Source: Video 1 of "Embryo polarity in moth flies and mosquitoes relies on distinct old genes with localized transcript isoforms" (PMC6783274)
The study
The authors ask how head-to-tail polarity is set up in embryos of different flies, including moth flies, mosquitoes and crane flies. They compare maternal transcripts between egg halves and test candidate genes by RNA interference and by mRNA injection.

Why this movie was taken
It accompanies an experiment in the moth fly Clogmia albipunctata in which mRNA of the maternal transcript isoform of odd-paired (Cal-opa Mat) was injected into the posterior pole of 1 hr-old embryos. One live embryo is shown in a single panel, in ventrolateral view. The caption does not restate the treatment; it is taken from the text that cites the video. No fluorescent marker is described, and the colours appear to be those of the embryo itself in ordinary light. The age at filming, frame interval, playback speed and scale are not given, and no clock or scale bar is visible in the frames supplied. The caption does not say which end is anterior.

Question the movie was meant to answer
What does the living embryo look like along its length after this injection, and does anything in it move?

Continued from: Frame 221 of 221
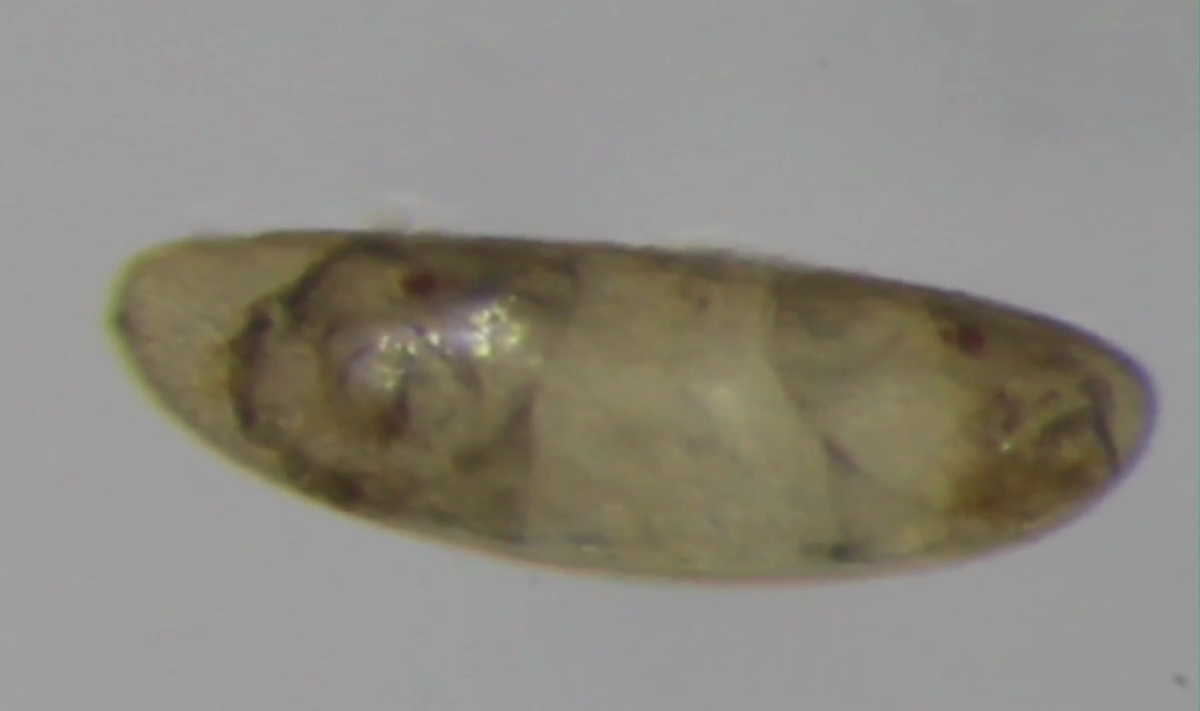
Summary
In a fly egg, maternal mRNA gives the two ends different identities before zygotic genes take over. Normally the anterior forms the head and the posterior the tail. Odd-paired encodes a zinc-finger transcription factor. In moth flies its maternal form switches on the early head genes homeobrain and sloppy-paired, and supplying it at the posterior before the blastoderm forms can give a double head (PMC13446688).

The movie shows the late outcome, not the patterning. From frame 1, each half has a pigmented eyespot and dark, folded, head-like cuticle, with pale yolk or gut between them and no recognisable tail. While the whole egg drifts and turns by about 2°, tissue inside both heads moves. In the head nearest its pole, amber tissue beside the mouthpart-like folds is pulled inward by up to about 1% of egg length and released, with larger pulls beginning near frames 5, 38, 65, 90, 126, 162, 182 and 216. In the head set back from its pole, a knob on the outer edge makes two smaller strokes, at about frames 49–57 and 199–206. Eyespots, terminal fold and the borders of the pale middle stay nearly fixed to the shell. A bright point in the middle comes and goes out of time with the strokes and is probably a reflection. No clock is visible, so durations are unknown.

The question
The movie answers both parts. Its anatomy is fairly clear: frames 1, 57, 140, 191 and 221 all show an eyespot and head-like dark structures in both halves, arranged roughly as mirror images around a pale middle. This fits a double head, though mouthparts cannot be identified with certainty and the original anterior is unmarked.

Something does move, in both heads. The movements are local, repeated and reversible, and neighbouring structures do not share them, so egg drift, roll or focus cannot explain them. Muscle acting on pharynx or mouthparts is the best explanation. Unmanipulated embryos of this species begin muscle contractions only about 7 h before hatching (PMC3883683), so this one is probably near that stage. Neural control is not shown, and without a control embryo the movie alone cannot prove that the injected mRNA caused the duplication.

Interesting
1. The two heads move out of step: one works repeatedly, the other only twice clearly. Each may have its own muscles and motor centre, or the muscles may be twitching without nerves. I am confident of the timing, not of the control. Longer filming, nerve and muscle staining, and silencing of neural activity would separate these.

2. The two halves are unequal: one stops well short of its pole, leaving a clear space, while the other nearly fills its end. The ectopic head may have formed from fewer cells, or the body may simply have shortened or shifted. I am confident of the gap, not its cause. Marking the injected pole and staining for head and segment genes would test this.

3. Both eyespots lie along one flank and the moving tissue of both heads along the other. Head-to-tail identity may have been duplicated while back-to-belly patterning stayed intact. The arrangement is clear; the inference is moderately sure. Dorsal and ventral marker staining would test it.

4. The pale middle keeps sharp borders and shows no contraction wave while the heads work. It could be yolk in a midgut shared by two anterior halves, or yolk left where trunk tissue failed to close around it. Midgut, muscle and epidermal staining with optical sections would decide.

